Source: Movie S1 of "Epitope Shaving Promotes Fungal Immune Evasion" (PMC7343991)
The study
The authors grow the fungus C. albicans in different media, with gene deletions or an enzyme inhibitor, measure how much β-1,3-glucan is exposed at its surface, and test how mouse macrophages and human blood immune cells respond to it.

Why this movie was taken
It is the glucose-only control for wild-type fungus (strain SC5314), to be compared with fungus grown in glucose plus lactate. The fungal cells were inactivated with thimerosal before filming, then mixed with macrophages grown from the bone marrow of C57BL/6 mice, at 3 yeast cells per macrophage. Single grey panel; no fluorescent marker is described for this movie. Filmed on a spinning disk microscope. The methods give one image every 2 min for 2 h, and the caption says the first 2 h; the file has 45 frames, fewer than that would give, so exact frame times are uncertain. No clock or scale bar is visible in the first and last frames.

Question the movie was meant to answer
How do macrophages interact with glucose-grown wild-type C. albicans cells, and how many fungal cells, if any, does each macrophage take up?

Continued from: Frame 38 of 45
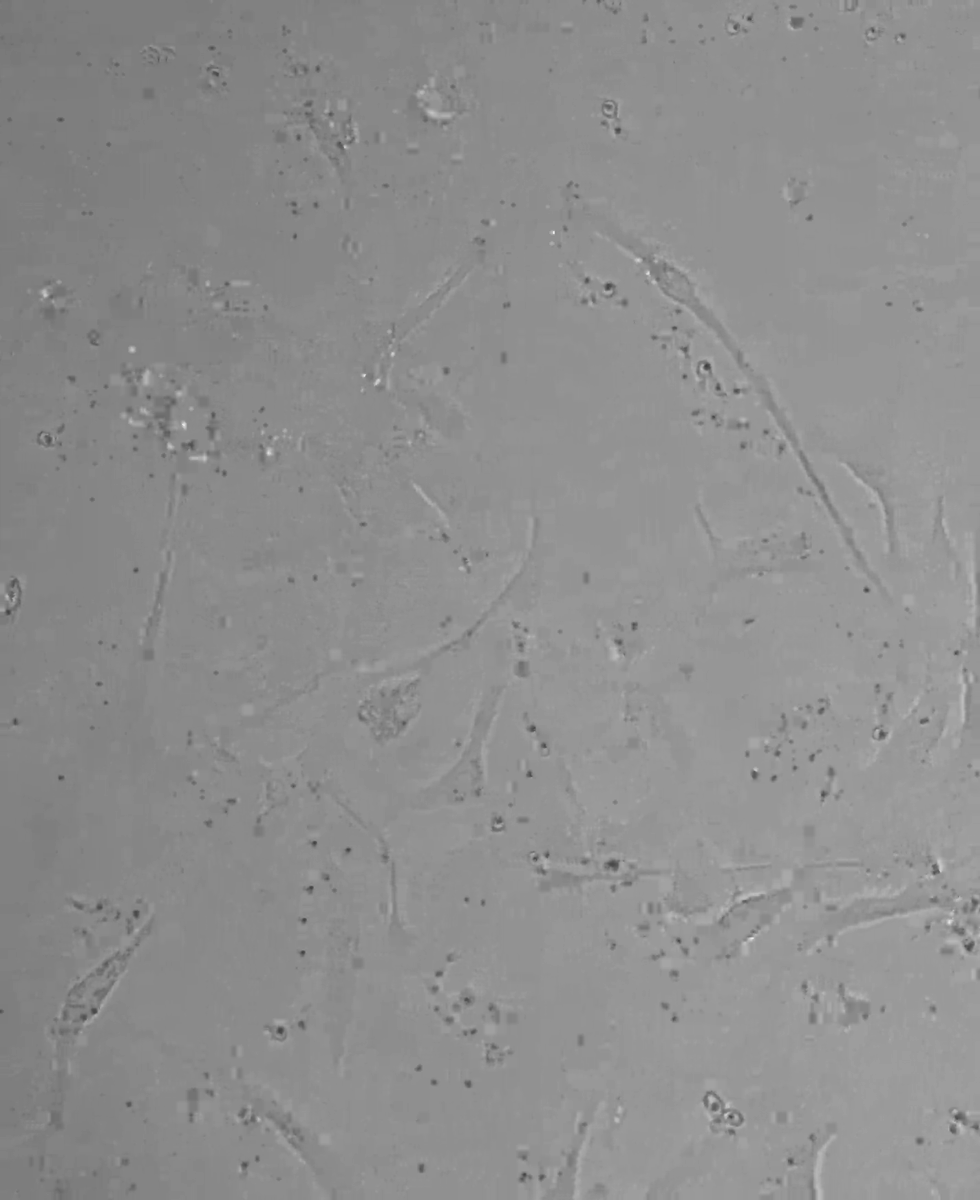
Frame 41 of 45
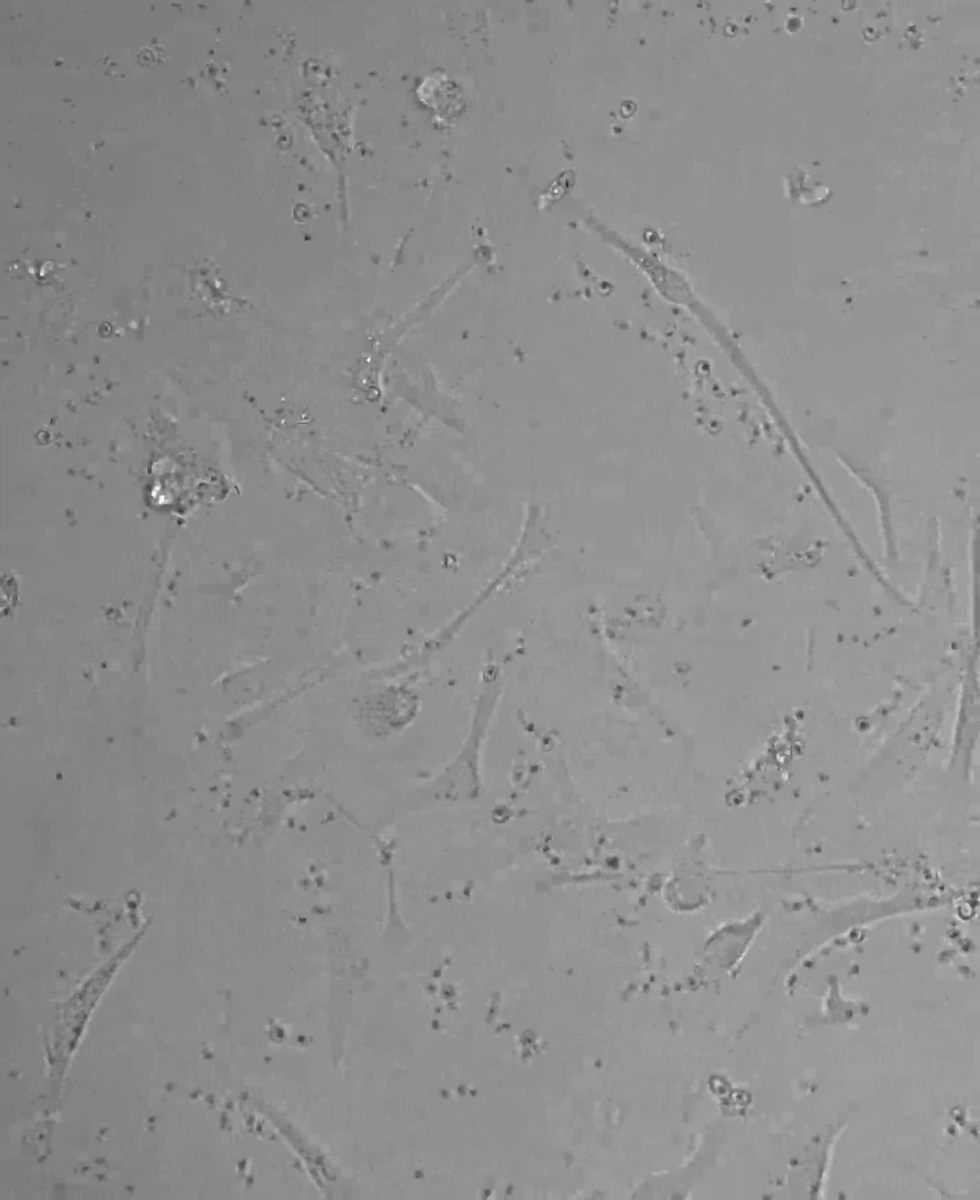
The two neighbouring macrophages in the close-up change shape in turn. The oblique cell first lengthens until its upper end reaches the thin horizontal process, then shortens within one frame into a compact wedge clear of it, which fits adhesion release and actomyosin contraction. Its flat neighbour meanwhile draws in to a small ring. Yeast line the ground just below the wedge, but none is seen to enter.

The right-hand yeast pile tightens from a loose scatter into a dense diagonal cluster, mostly between frames 39 and 40, when sharper detail also exaggerates the change. Because killed yeast cannot move, they are probably sticking together or being gathered by a thin macrophage beneath; no cell outline shows which. The dark bodies in the lower-left spindle cell and along the bottom-right macrophage persist.

At upper left, the granular mass contracts around a bright core, then shows ragged edges and a side lobe of ringed bodies, possibly yeast, as it keeps moving toward the long process below. Active rounding therefore competes with collapse. The upper spindle macrophage's thin strand is visible again with yeast along it, so its earlier disappearance was mostly lost image detail.

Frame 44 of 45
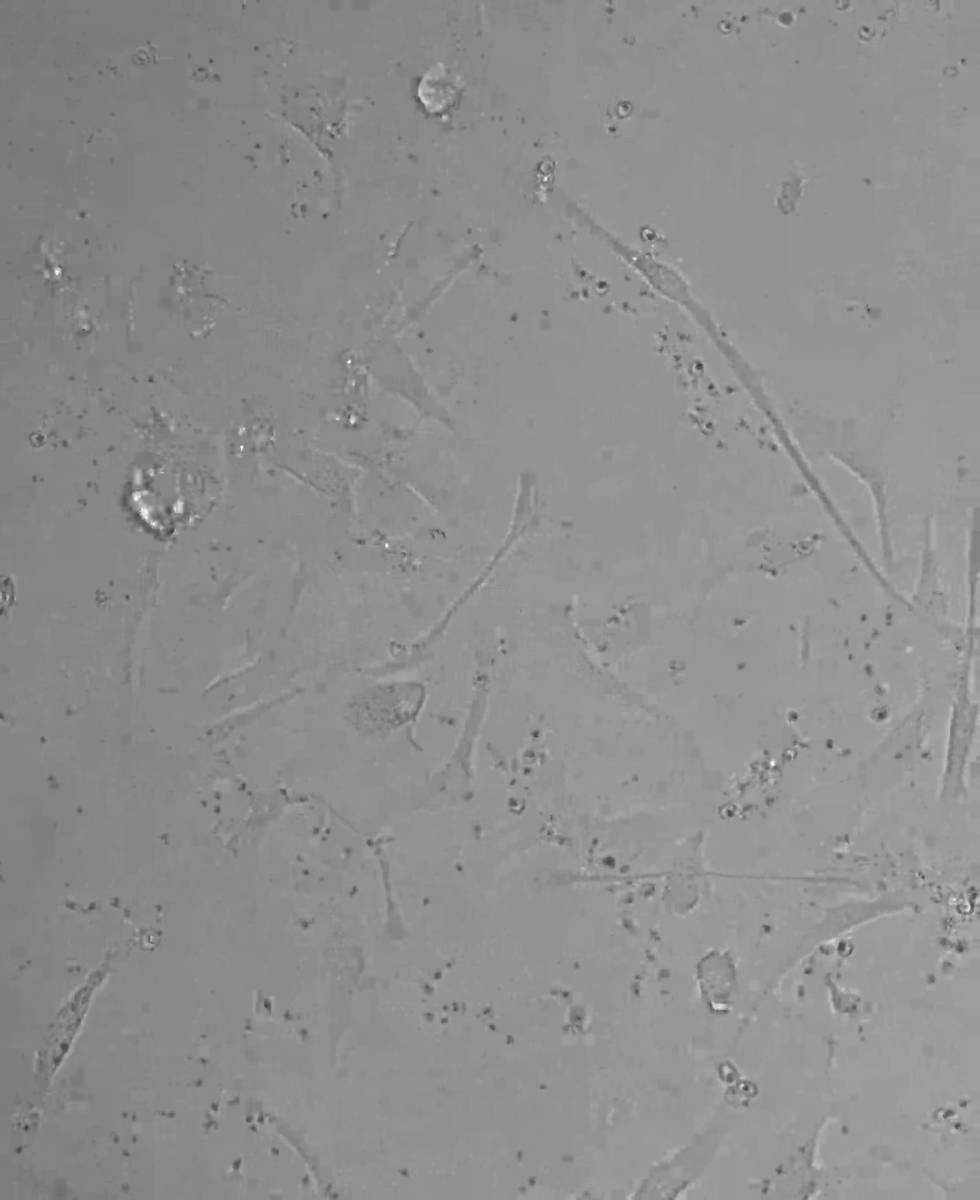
The lower-left spindle macrophage draws back its upper tip, mainly between frames 42 and 43, leaving nearby yeast just beyond it, while its dark bodies stay packed inside the shortened outline. Bodies that stay with a contracting cell are more likely internalised or firmly bound than simply overlying it, although vacuoles would also stay. The bottom-right macrophage likewise keeps its dark bodies along its margin.

In the close-up, the wedge-shaped macrophage turns upright, then rounds into a compact oval with a bright lower rim, probably as cortical actomyosin contracts. Some yeast below it end up scattered to its left, so its contact with them looks loose; none can be followed inside. Its neighbour opens from a ring into a low-contrast body with an arm across the thin process, suggesting re-spreading. The granular central macrophage forms a smooth crescent edge and a tail, as a polarising cell would.

At upper left, the granular mass's compact bright core opens into a rounded, ring-like body without clearly growing overall, leaving blebbing or re-spreading possible. The right-hand pile loosens slightly, weakening my suggestion of gathering.

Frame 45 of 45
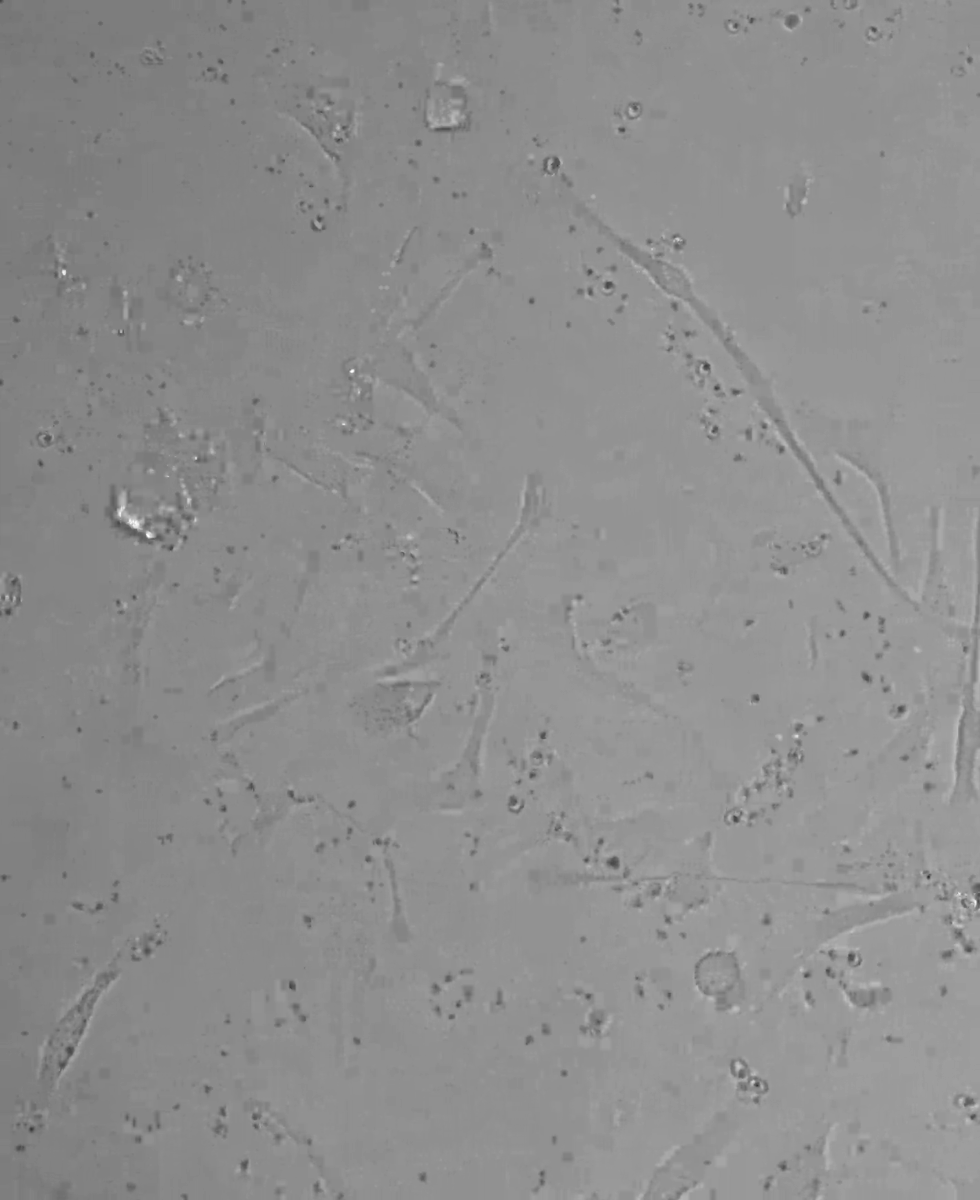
The macrophages end the film still switching shape, and no new yeast uptake is seen in this last step. In the close-up, the oval cell rounds into a smooth circle with a short stub below it, either a small protrusion or a neighbouring yeast; this fits even cortical tension and resembles its earlier reversible rounding. The small phagocyte beside the curved macrophage flattens and elongates sideways among yeast without visibly taking one in. At upper left, the granular mass loses its rounded outline and becomes a ragged bright crescent of similar extent, so blebbing or injury is more likely than stable re-spreading.

The lower-left spindle macrophage keeps its dark bodies, and yeast again lie against its upper tip, although the tip itself has not re-extended. The bottom-right macrophage still carries dark bodies along its margin.

Overall, this glucose control shows frequent, often loose contacts, one budded yeast that seems to pass into a spindle macrophage, a row of yeast retained by another, and one strong candidate for multiple uptake. Without a marker separating internal from external yeast, a reliable count per macrophage is not possible here.

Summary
Mouse bone-marrow macrophages keep reshaping themselves among killed *C. albicans* yeast, so chance meetings become contacts that may hold or fail. Frame times are uncertain: 45 frames cover about 88 min at 2 min each, or 2 h if they span the full film.

In frames 1–8, yeast settle onto the macrophage layer while macrophages retract and extend processes, probably through actin protrusion and actomyosin contraction. On the left, a budded yeast beside a spindle macrophage's process (frames 5–6) appears inside that cell's swollen tip (frames 7–9) before the cell collapses (frame 10). In frames 8–20, several other yeast swing away from tips or are left behind. From frame 22, a lower-left spindle macrophage carries several dark bodies, which stay with it to frame 45. From frame 30, a bottom-right macrophage carries yeast-like bodies along its margin. In the close-up, one cell re-adheres early, and its neighbour rounds up (frame 18), then alternates between rounded and spread.

In other work, Dectin-1 binding to β-1,3-glucan drives uptake. Neither the receptor nor glucan is visible here. Fine image detail fades and returns (sharper again at frames 22, 26 and 40), as it also does in two of the study's other movies, which caused some apparent retractions and yeast losses.

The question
The movie answers this partly. It shows that macrophages approach and touch glucose-grown yeast, and that many contacts are loose (frames 12, 25, 35). The closest it comes to showing uptake is the left spindle cell: two joined yeast cells lie outside in frame 6 and within its outline in frames 7–9. The best evidence for multiple uptake is the lower-left spindle macrophage: roughly seven to nine dark bodies, similar in width to free yeast's dark centres, stay within its outline from frame 26, and they stay packed inside as its tip shortens in frames 42–44. The bottom-right macrophage retains three or four bodies from a row that lay just outside it in frames 28–29. All could still be bound or overlying yeast, and the lower-left bodies could be vacuoles. At least one macrophage therefore probably took up several, but I cannot give a reliable number per cell. Many yeast remain outside visible outlines at frame 45. This movie alone cannot show any effect of lactate.

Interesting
1. Two neighbouring macrophages in the close-up round and re-spread at different times (one flattens in frames 8–12; the other rounds by frame 18, spreads by 35 and rounds again at 45). This could be cycling adhesion and cortical tension rather than death. I am fairly confident of the reversals, less of the cause. Live F-actin and viability dyes, with and without myosin inhibition and without yeast, would test it.

2. The left spindle cell collapses within about one frame, soon after yeast enter its tip (frames 7–10), and dark bodies then lie strung beside it. Uptake may trigger contraction, or the timing may be chance, and the yeast may have been released. My confidence in any link is low. A membrane dye, labelled yeast and an outside-only anti-*Candida* stain over many such cells would separate these.

3. The elongated upper-right macrophage lengthens by about a fifth from frame 26 to 45 while yeast remain beside its flank without evident engulfment. Proximity may not suffice, perhaps because the flank captures poorly, yeast differ in exposed glucan, or they never touch it. I am confident they persist nearby, unsure why. Three-dimensional imaging with Fc–Dectin-1-stained yeast, and placing yeast at tips versus flanks, would help.

